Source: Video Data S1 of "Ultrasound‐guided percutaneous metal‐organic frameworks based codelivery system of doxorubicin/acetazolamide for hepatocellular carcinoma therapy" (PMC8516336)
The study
The authors load the anticancer drug doxorubicin (DOX) and the carbonic anhydrase inhibitor acetazolamide (ACE) into a pH-responsive zinc-imidazolate nanocarrier, (DOX+ACE)@ZIF-8, and test it on cultured tumour cells and in rats with liver tumours.

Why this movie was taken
It is the live-cell imaging part of the in vitro work, made to follow the carrier and its drug inside cells. Cultured rat Walker 256 tumour cells (called hepatoma by the authors) are incubated with (DOX+ACE)@ZIF-8. Hoechst 33258 stains nuclei (blue). DOX is itself fluorescent, presumably the red channel. Green is not explained in the available text; it may be a lysosome dye, but this is unsure. Overlapping channels give mixed colours: red with green looks yellow, red with blue looks violet. One merged panel, 12 frames; interval and total duration not stated. Scale bar 15 µm.

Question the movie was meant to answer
Where in the cells is the fluorescence of each colour, and does its distribution or intensity change during incubation?

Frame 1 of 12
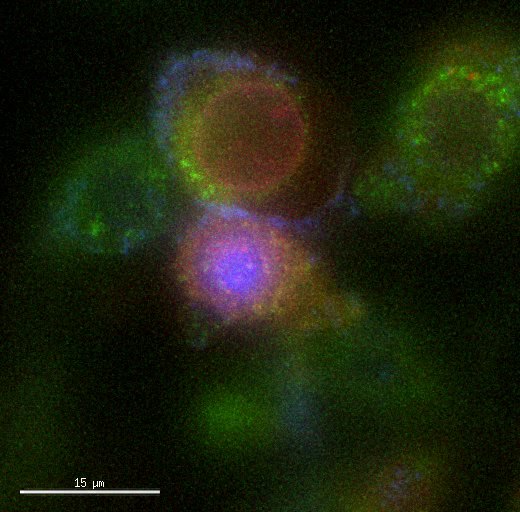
These are living Walker 256 rat tumour cells handling a drug carrier. Particles like ZIF-8 are usually taken up by endocytosis and pass into acidifying endosomes and lysosomes, where acid breaks the zinc-imidazolate lattice. Freed DOX can then cross into the nucleus, intercalate into DNA and block topoisomerase II, while acetazolamide inhibits carbonic anhydrase and so disturbs pH control. The movie asks whether DOX stays with vesicles or reaches nuclei.

Already the cells differ. In the upper central cell, a smooth round compartment 11 to 12 µm across has a bright rim of presumed DOX signal, but inside it the signal is no stronger than in the cytoplasm. Its rim also shows faintly in the Hoechst channel, so it is probably the nucleus with little drug concentrated on chromatin, though a large vacuole is possible. Granules carrying the unidentified dye crowd beside it, as perinuclear lysosomes would. Other granules along the cell edge are much stronger in the Hoechst channel than the compartment, so dye held in vesicles or autofluorescence probably contributes there. The cell just below is the richest in presumed DOX, which covers both its cytoplasm and its strongly Hoechst-positive centre, perhaps because its membrane is leaky. The right-hand and left cells keep their granules around dim, probable nuclei with little DOX. Uptake was therefore under way before filming, but one frame cannot show release.

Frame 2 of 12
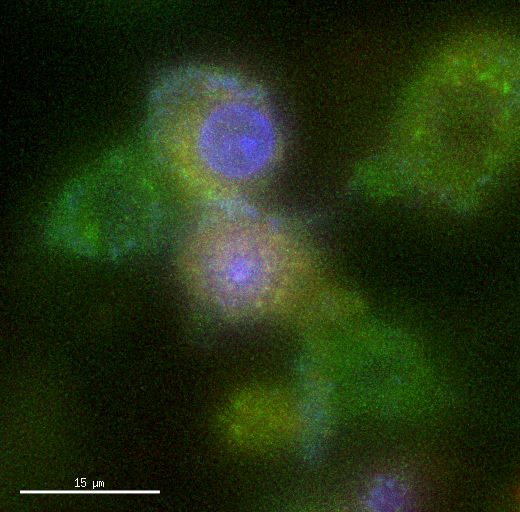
The upper central cell's nucleus has become strongly Hoechst-positive and looks condensed. A sharply bounded Hoechst-stained disc about 8 µm wide, with one dense chromatin spot, sits where the 11 to 12 µm compartment was. This strengthens the nuclear reading over a vacuole. The cell has also lost the dim lobe on its right side, so it has probably shrunk. Shrinkage with rising Hoechst fits early death, when chromatin compacts and the membrane admits or retains more dye. DOX damage could cause this, but no control is shown; a focus change could make the nucleus look smaller, though it would less easily explain the new stain.

A cell at the lower edge also gains Hoechst signal, while the neighbour below the upper cell loses about a quarter of its nuclear Hoechst signal, so staining is not rising uniformly. That neighbour keeps nearly all its presumed DOX, so the drug is not leaving it. The unidentified dye rises in every cell, most in the lower-right one, while granules in the upper and right-hand cells stand out less, from vesicle leakage or defocus. The right-hand nucleus remains dim, so its chromatin still shows little DOX.

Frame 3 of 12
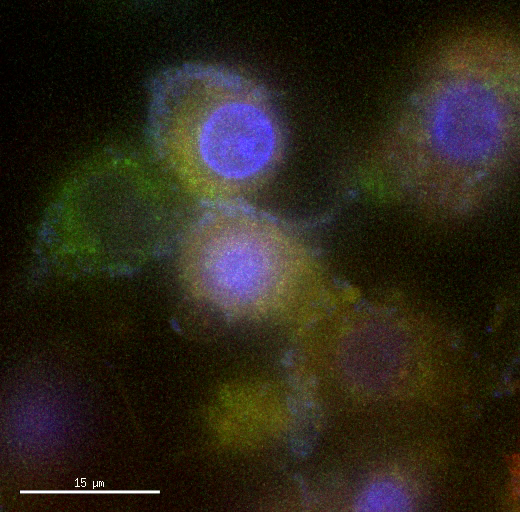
Hoechst is now reaching DNA in most cells, though at different rates. The right-hand nucleus, a dim hollow before, has become a strongly stained disc about 8 µm wide. The upper nucleus is brighter at its rim and interior, and the neighbour below shows a broader stained centre. A lower-right nucleus appears faintly. The left cell's nucleus stays dark, with granules around it. The upper nucleus has not shrunk further and its chromatin spot stands out less, so my earlier condensation and early-death reading is weakened. Gradual dye entry into living cells fits better, though membrane damage remains possible. A focus shift probably exposed some nuclei, but not the right-hand one, already outlined.

The presumed DOX signal now rises in the cells that had little. It increases by about half or more in the right-hand and lower-right cells, over nucleus and cytoplasm alike, while the DOX-rich neighbour slips slightly, so a brighter exposure alone would not explain it. Drug uptake or redistribution fits, but overlying cytoplasm hides whether chromatin receives any. Meanwhile the unidentified dye fades in nearly all cells, most in the lower-right one, reversing the previous rise; vesicle de-acidification, leakage, bleaching or focus could cause this.

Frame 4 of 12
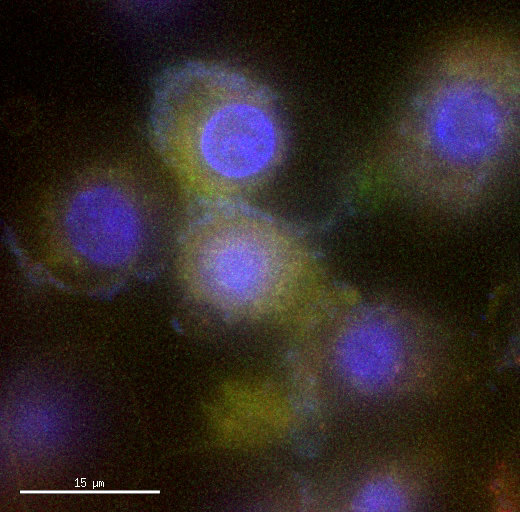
Hoechst has now reached the last dark nuclei in view, and staining starts at a different moment in each cell. The left cell's nucleus goes from a dark hollow to a stained disc about 8 µm wide within one interval, and the lower-right nucleus from faint to strong. In cervical cancer cells Hoechst 33258 barely enters by itself over 20 minutes, but calcium-driven uptake can load it without membrane rupture [PMC7948979]. Cell-by-cell onset therefore points to a change in permeability, not necessarily to death.

The left cell changes in several ways at once, which makes membrane injury the stronger reading there. Many of its unidentified dye granules vanish, and its lower-left edge has moved outward into a thin arc away from the cytoplasm, suggesting swelling or a lifted membrane. A separate ring-shaped body about 4 µm wide appears nearby, perhaps a shed bleb, although its origin is not seen. A focus change could contribute to each of these.

Presumed DOX signal in the left cell nearly doubles in the same interval, over the nucleus as much as the cytoplasm, and it also rises in the lower-right cell. This fits drug entering or spreading through a more permeable cell. Cytoplasm above and below the nucleus is included in the signal, so delivery to chromatin is not shown.

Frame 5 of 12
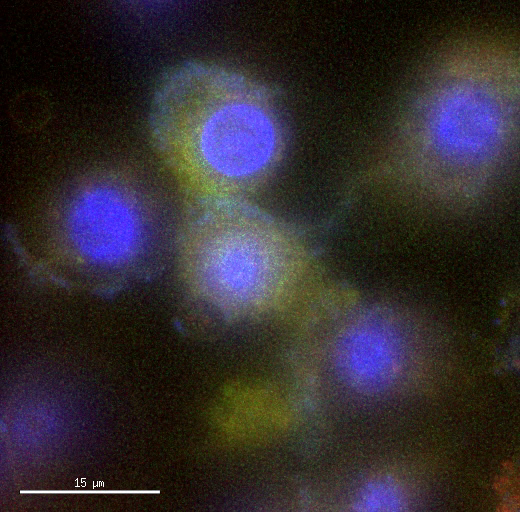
The left cell's DNA is still taking up Hoechst: its nucleus brightens by more than half while staying about 7.5 to 8 µm wide, its softer edge making the slight narrowing an unsafe sign of condensation. Filling over two intervals shows that staining starts quickly, then builds as dye binds free DNA sites, which dye-permeable living cells could also do. The right-hand and lower-right nuclei brighten as well. The upper nucleus looks more even partly because its brightest areas have reached the top of the display range, so this does not show that its DNA is saturated.

The unidentified dye stops fading and rises slightly in most cells, including the left cell, but as a diffuse signal without the lost granules. The upper cell keeps its perinuclear dye beside a fully stained nucleus, so lysosomal loss and Hoechst entry are not strictly linked. The thin arc below the left cell has not moved outward, so swelling is not progressing on that side.

Presumed DOX gains only slightly in the left cell after its jump, and not selectively over the nucleus. Its entry or redistribution has therefore slowed, and drug on chromatin remains unproven.

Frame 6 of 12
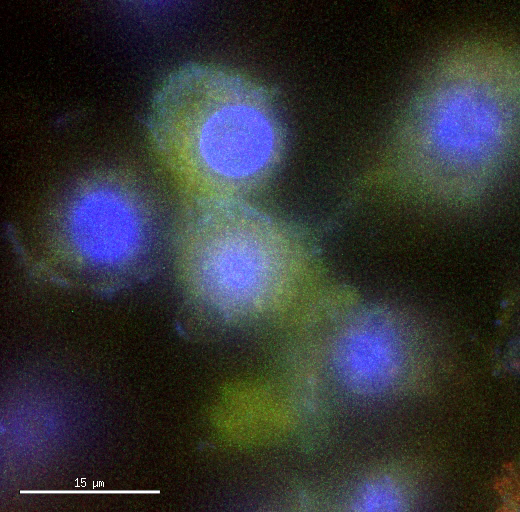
The nuclei are still gaining Hoechst, even though the brightest ones look constant. The upper and left nuclei have reached the top of the display range over much of their area, but the glow around both continues to strengthen and the right-hand and lower-right nuclei brighten measurably. More dye is therefore still binding, and the smooth, even look of the upper nucleus cannot show that its DNA is saturated or its chromatin uniform. No nucleus fragments, which gives no support for advancing apoptosis.

The unidentified dye rises by roughly 15 to 30% in many cells at once. It strengthens as a diffuse haze around the right-hand nucleus, through the neighbour below the upper cell and around the left nucleus, and the rounded body with no visible nucleus also gains it. Dye leaking from vesicles into cytosol could give such a haze, but the shared timing fits a focus or exposure change at least as well.

A short curved strand now appears well outside the cytoplasm, on the opposite side of the left cell from its lifted edge. It may be another part of a ballooned membrane. Presumed DOX does not rise in step with the dye, and no nucleus selectively gains it.

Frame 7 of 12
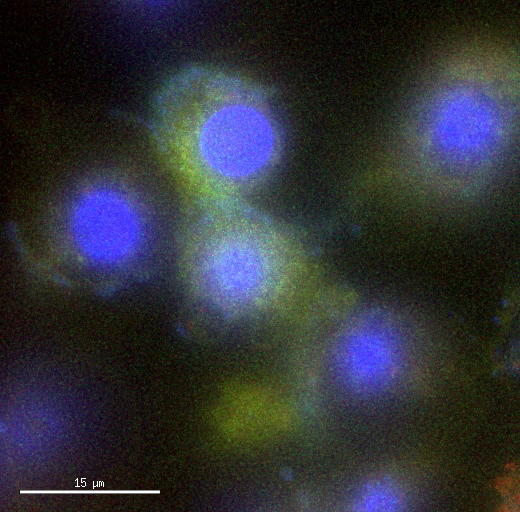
Hoechst uptake continues at a slower pace. The right-hand nucleus brightens clearly and the lower-right one a little, while the upper and left nuclei are too close to the top of the display range to follow; the glow around them still strengthens. The upper nucleus stays about 8 µm wide, and none of the nuclei fragments. The movie therefore gives no sign of classical apoptotic nuclear breakdown in this interval, although it cannot exclude finer DNA damage.

The unidentified dye does not continue its rise: it dips by a few percent around the right-hand and left nuclei and in the rounded body, while the neighbour below the upper cell keeps or slightly gains dye around its nucleus. Part of the earlier jump was therefore probably fluctuation in focus or exposure, and it is poor evidence for dye leaking from vesicles. The upper cell still holds its dye on one side of the nucleus, as a persisting perinuclear vesicle pool would.

Presumed DOX holds at the level reached earlier in the left, right-hand and lower-right cells, with no selective nuclear gain. The left cell's lifted edge and the strand opposite it persist, so its altered outline is not momentary.

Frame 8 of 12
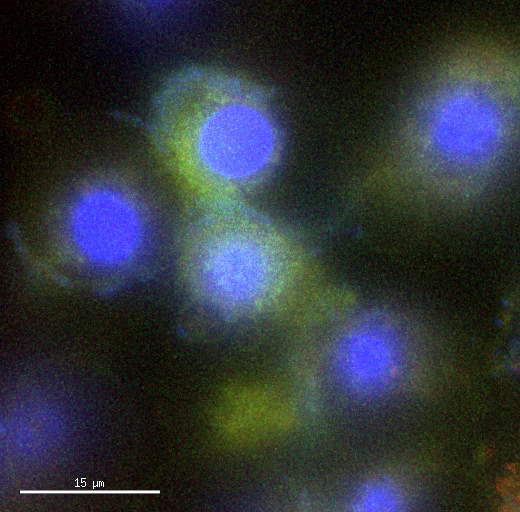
The nuclei are still taking up Hoechst. The lower-right nucleus, the right-hand one and the one below the upper cell all stain more strongly, as expected if their DNA still has free dye sites; a small focus shift could add to this. The upper and left nuclei are at the top of the display range and cannot be followed directly, but the glow around them still grows. The upper nucleus remains about 8 µm wide, and none of the nuclei fragments.

The unidentified dye turns upward again by about 5% in most cells. It persists beside the upper nucleus and around the neighbour below it, so this pool is not draining away. The presumed DOX signal stays level and gives no selective nuclear gain. In the lower-right cell, a speck of it at the nuclear edge stays in place and looks sharper than before, more like drug or carrier held in a vesicle than drug spread through chromatin, though one speck cannot settle this.

The left cell keeps its thin lifted edge and the strand on its opposite side, without further visible swelling.

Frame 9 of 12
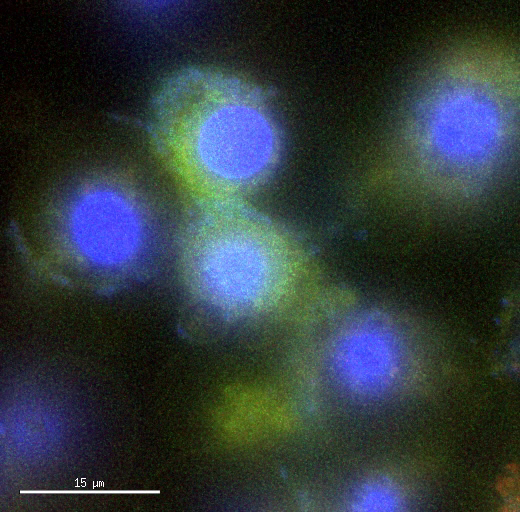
The unidentified dye now strengthens in every cell by roughly 8 to 12%, beyond any level it reached earlier beside the upper nucleus and around its neighbour. Because separate cells gain it together, changed exposure or focus competes with renewed dye uptake, and new lysosome activity or leakage cannot be inferred. In the neighbour the dye also overlaps the nucleus, more likely from cytoplasm above or below it than from dye on chromatin.

The lower-right nucleus and the one below the upper cell still gain Hoechst. Most of the bright nuclei have now reached the top of the display range, so their constant look says little about how full their DNA is. They also seem to fill out slightly, which growing glare would produce without any real swelling. None fragments.

The presumed DOX signal does not rise with the dye. The upper cell's perinuclear pool looks less mixed with it because the dye has brightened, not because DOX has fallen. The DOX-rich cluster at the lower-right edge keeps its brightness and granular form, and the speck at the lower-right nuclear edge stays put without spreading into chromatin.

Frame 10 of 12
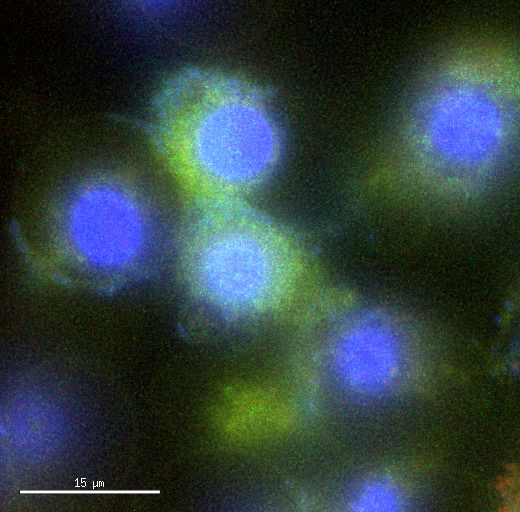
The unidentified dye rises again in every cell, by about 12%, continuing the climb of the previous two intervals. A sustained rise makes random flicker less likely, but a nearly proportional gain shared by separate cells still fits an exposure or focus drift, or general dye loading, at least as well as more acidic vesicles or leakage. The upper nucleus keeps about the same share of the signal relative to its cytoplasm, which supports cytoplasm lying above or below it, not dye binding chromatin.

The nuclei look constant because their Hoechst signal has reached the top of the display range. The glow around them still strengthens, so an end to dye uptake is not shown, and glare makes small size changes unreadable. None fragments.

The left cell's strand and lifted edge now join into a faint, nearly complete outline about 17 µm wide, standing well clear of the nucleus over much of its course. This looks like a ballooned plasma membrane or large bleb, which would fit lytic injury, although greater dye brightness may simply reveal an outline already present.

The presumed DOX signal stays nearly level. The lower-right cluster keeps its granular outline, and the nuclear-edge speck stays in place, so drug delivery to chromatin remains unproven.

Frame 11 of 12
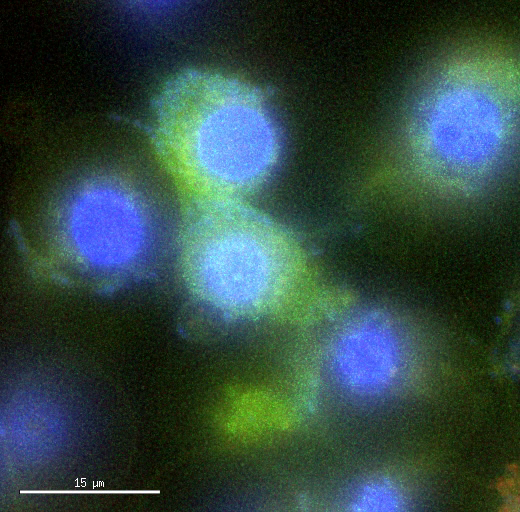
The unidentified dye keeps climbing, as it has since frame 8. It strengthens through the cytoplasm of the upper cell and its neighbour, in the rounded body and most strongly around the right-hand nucleus. A sustained rise is now more likely than flicker, but whether it reflects dye uptake, leakage from vesicles or exposure and focus drift is open.

The dye signal overlaps nearly the whole upper nucleus and much of the right-hand one. Freed dye may be entering nuclei, though nucleus and cytoplasm brighten nearly in proportion, as they would if out-of-focus cytoplasm simply overlay the nuclei. The left cell gains too, by about 11%, much like the upper nucleus; it only looks unchanged because it starts dim beside strong Hoechst. Bleed-through from Hoechst cannot be excluded, but it would not readily explain the equal gain in cytoplasm.

The nuclei remain at the top of the display range for Hoechst, so a true plateau cannot be read; none fragments. The left cell's wide, faint outline persists. Presumed DOX changes little: the rounded body looks less mixed with it because the dye has brightened, and the lower-right nuclear-edge speck stays put. No nucleus selectively gains drug.

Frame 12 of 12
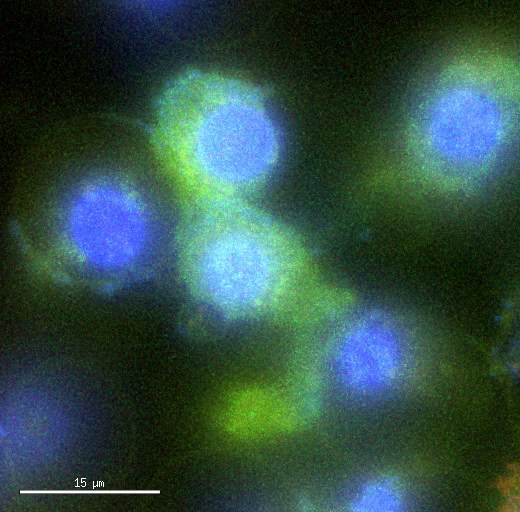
The cells end with brightly Hoechst-stained, unfragmented nuclei, while the unidentified dye rises for a fifth interval. The gain is again shared: the lower-right and left nuclear regions gain proportionally more than the already bright neighbour below the upper cell, and the haze also thickens around the right-hand nucleus. Since frame 5 the dye has roughly doubled in every cell with little change in its nucleus-to-cytoplasm balance. A diffuse rise without new prominent granules fits dye spreading through cytosol better than more acidic lysosomes, but general dye loading or a brighter exposure in that channel fits the shared doubling at least as well.

The left cell's faint outline still surrounds it at a distance from the nucleus, consistent with a persistent ballooned membrane or bleb.

Presumed DOX does not fall. It edges up slightly over nuclei and cytoplasm, which spill-over from the much brighter dye could produce, and the speck at the lower-right nuclear edge dims but remains in place. Over the whole movie, Hoechst fills nuclei up to the display limit, the dye falls and then returns diffusely, and DOX rises early in the initially poor cells and then stays near that level, with no demonstrated release into chromatin or nuclear fragmentation.

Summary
ZIF-8-type carriers are generally endocytosed and dissolve in acidic vesicles. In hepatoma HepG2 cells a related DOX-loaded ZIF-8 overlapped lysosomes at 1 hour and reached cytoplasm and nuclei by 4 hours [PMC10745904]. Only frame numbers give timing here.

In frame 1, presumed DOX is strong in the upper cell, where it rims an 11 to 12 µm probable nucleus, and strongest in the neighbour below. The left, right-hand and lower-right cells have little. The unidentified dye marks granules in several cells, and most nuclei lack Hoechst. Hoechst then enters nuclei at different times, the upper one at frame 2, the right-hand one at frame 3 and the left one at frame 4, and keeps building until most nuclei reach the display limit; no true plateau is shown. Between frames 2 and 4 DOX signal rises in the initially poor cells, then holds. Dye granules blur or fade, and from frame 5, with a dip at frame 7, the dye brightens diffusely in every cell.

No nucleus fragments, so classical apoptosis is not shown. Dye entry, granule loss, lifted membrane and rising DOX come together in the left cell at frame 4, which favours membrane injury there, perhaps lytic death. Permeable living cells and focus change are not excluded.

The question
The movie answers partly: it shows where each signal lies and that each changes. Hoechst-channel signal is strong in one nucleus and in cell-edge granules at frame 1, appears in the other nuclei in view by frame 4, and climbs to the display limit. The unidentified dye begins in perinuclear granules, rises at frame 2, fades at frames 3 to 4, jumps at frame 6 and climbs from frames 8 to 12. Presumed DOX roughly triples or more over the left, right-hand and lower-right nuclear regions between frames 1 and 4 or 5 in the left and lower-right cells and doubles in the right-hand one, with similar gains in cytoplasm, while the upper cell gains less and its neighbour stays bright.

This shows more presumed drug signal in cells, but not carrier breakdown or release into chromatin: the carrier is unlabelled, cytoplasm overlies nuclei, and channel identities, focus and exposure are uncertain.

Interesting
First, the left cell's edge lifts into an arc at frame 4, a strand appears opposite at frame 6, and by frames 10 to 12 a faint outline about 17 µm wide surrounds it. A similar faint dome lies around the out-of-focus cell at the lower left. These could be ballooned membranes in lytic injury, perhaps from carrier zinc or drug (moderate to low confidence). Hoechst 33258 can also enter cancer cells without membrane rupture [PMC7948979], so propidium iodide, LDH release, a membrane dye, and empty-carrier or zinc-chelator controls would test it.

Second, the unidentified dye changes from granules to a diffuse signal. Lysosomes may leak (low confidence), but its near doubling in all cells from frames 5 to 12 suggests a shared cause such as dye loading or exposure. Galectin-3 puncta, dextran release, single-dye controls and z-stacks would help.

Third, the upper cell's 11 to 12 µm compartment is replaced by an 8 µm Hoechst disc in frame 2. The nucleus may have shrunk, or a vacuole or another focal plane was seen first. DOX fluorescence falls when it binds DNA in solution [PMC7554696], so weak nuclear signal need not mean little drug (low confidence). A nuclear-envelope marker, z-stacks, DOX lifetime imaging and Hoechst-free cells would separate these.

